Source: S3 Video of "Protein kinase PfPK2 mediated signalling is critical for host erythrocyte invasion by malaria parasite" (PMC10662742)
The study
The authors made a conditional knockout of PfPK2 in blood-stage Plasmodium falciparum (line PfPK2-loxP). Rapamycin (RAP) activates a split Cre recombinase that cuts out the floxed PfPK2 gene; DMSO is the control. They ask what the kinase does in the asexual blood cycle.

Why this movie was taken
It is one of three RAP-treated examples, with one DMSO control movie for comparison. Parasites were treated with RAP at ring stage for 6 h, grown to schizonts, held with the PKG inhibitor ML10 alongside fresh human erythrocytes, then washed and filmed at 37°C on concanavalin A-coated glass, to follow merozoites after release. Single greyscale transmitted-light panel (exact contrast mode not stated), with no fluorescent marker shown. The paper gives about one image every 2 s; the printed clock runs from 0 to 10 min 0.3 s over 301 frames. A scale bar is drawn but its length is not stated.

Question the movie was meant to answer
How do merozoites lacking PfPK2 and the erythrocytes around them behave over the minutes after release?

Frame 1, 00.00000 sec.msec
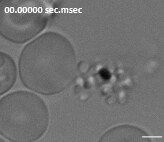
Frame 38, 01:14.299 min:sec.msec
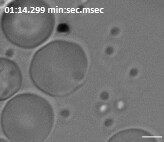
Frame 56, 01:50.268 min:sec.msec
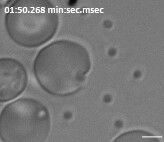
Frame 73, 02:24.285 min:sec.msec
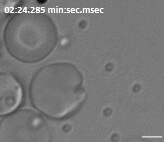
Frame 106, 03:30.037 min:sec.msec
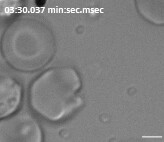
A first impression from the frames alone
Host deforms in two separate waves at one site, with a nearly smooth pause of about 25 s and a merozoite-sized body just inside the rim. Seen: the rim caves in at 0:44–0:50. At 1:08–1:14 it is nearly round, with a faint ring and then a dark body just inside it. By 1:24 a sharp, lasting notch has formed at the same place. Inference: there are two readings. In the first, the merozoite pulled, paused and re-engaged without entering (arrest). In the second, it embedded or entered during the first wave, and the notch is a focal version of the delayed host response. The pause resembles the lag between entry and host shape change described for wild-type parasites (PMC4344246), so the arrest reading is less secure than the later frames suggest. A lasting focal response at the entry site, instead of whole-cell spikes, would be unusual.

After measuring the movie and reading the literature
Red cell dents, recovers, then dents again
In one red blood cell the rim caved in where malaria parasites touched it, became round again for about 22 seconds, then formed a lasting notch at the same spot, a timing that resembles the known delay before a red cell reacts and does not show that a parasite got in.

What could not be tested comes first: without a membrane dye, depth information or a rhoptry marker, whether the body is inside or outside the host is open. The finding rests on one cell, and none of the three other movies gives a clean repeat.

The observation holds in that cell. Two bodies touch the rim at 0:32-0:42, the rim caves in at 0:44-0:50, is smooth from about 0:52 to 1:12, and forms a lasting notch at the same place from 1:14. Rim tracing gives median inward departures of 0.60 px before, 2.84 in the first wave, 0.61 in the pause and 3.83 in the second wave. The pause is about 22 s. Steady adherent merozoites argue against defocus. The faint ring is above the highest distant sector in 6 of 7 scored frames, one of them only barely. Two corrections: at least two bodies are involved, and "inside the rim" means inside a two-dimensional outline.

The timing is close to ordinary. Frame 17 to the second wave is about 42 s. The DMSO cell shows deformation, a nearly smooth interval and renewed folding at about 34 s, though another merozoite overlaps it then. Published wild-type events have 9-13 s of pre-invasion, 10-11 s of entry, and 31-38 s before echinocytosis. In motor mutants the response comes at a set time after the stimulus even if entry is delayed, and it occurs when AMA1-RON2 or actin is blocked. So the pause cannot show entry and does not weaken the arrest reading, contrary to the reader's inference. Bodies at the rim at 8-10 min suggest embedding without completed entry; that is inference.

Evidence against this reading: the 22 s gap is shorter than the published post-entry lag; the rim was already disturbed at frames 1-4, so the clock may start earlier; and the interior stays far smoother than the DMSO echinocyte, texture up to 5 through frame 66 once the pause begins against 18. The second wave is thus a notch and later an angular outline, not classic spiking. Both S4 knockout cells did crenate, so the notch is not general to the mutant.

The paper shows this cell in Fig 4Ac, including the round rim with disc and the notch, but not the strongest first caving, and the passages read do not discuss the waves or pause. The nearest paper opened, PMC7644091, already describes deformation, pauses and delayed response in failed invasions. What remains new is one focal, lasting notch of untested cause.

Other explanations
1. Complete early entry in wave 1, ring as an internal parasite, notch as a focal host response (about 15%). For: ring inside a smooth outline. Against: one projected plane cannot separate inside from above or below; bodies remain at the rim for minutes. Untested in 3D.
2. Pull, release, re-engage: two waves of merozoite-driven deformation (about 12%). For: multiple deformation waves are described, and the rim was already disturbed at frames 1-4. Against: the notch lasts minutes.
3. Different merozoites make the two waves (about 6%). Two bodies take part in wave 1 and neither is seen to leave. Against a newcomer: the free body near the rim at 33-36 moves away and both free bright bodies are accounted for at 37-39, but at 2 s intervals an arrival from above could be missed.
4. Focus or haemozoin shadow makes the pause (about 2%): steady adherent merozoites and smooth frames outside 30-33 argue against it.

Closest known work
Nearest: PMC7644091 (passages read). Times deformation, pause, internalisation, pause, echinocytosis; failed types B (ejected) and C (deformed without entry); echinocytosis onset at a set time after the stimulus. Same: deformation, quiet interval, delayed response, failed entry. Left as new: only a lasting one-site notch with little crenation, in one PfPK2-depleted event.
PMC4344246 (passages read): wild-type kinetics, multiple deformation waves, merozoites that embed yet fail with RON2 peptide, echinocytosis with AMA1-RON2 blocked, slow recovery. No one-site notch in the passages read.
PMC8206130 (passages read): lattice light-sheet of deformation, recoil, R1 and cytochalasin D arrest, late ejection; has the 3D data lacking here.
PMC7723409 (passages read): SUB2 or AMA1 loss, echinocytosis, then rounding and lysis.
PMC6530879 (passages read): PKAc- or ACbeta-null merozoites deform cells and trigger echinocytosis without invading.
PMC8184214 (passages read): CD55; entry blocked, echinocytosis kept.

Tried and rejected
Rim tracing after about frame 66 was rejected: it jumps to neighbouring cells. Neighbour-cell radius as a size control failed (fits 8.9 to 33.8 px), so the apparent host area fall (2877 to 2594 to 2496 px) is not claimed. A departing bright companion at frame 26 was considered and dropped: that body appears to come from free merozoites on the right. The central ring at frames 110-125 and later swirl could be a cell dimple or a parasite and are not used as evidence of entry.

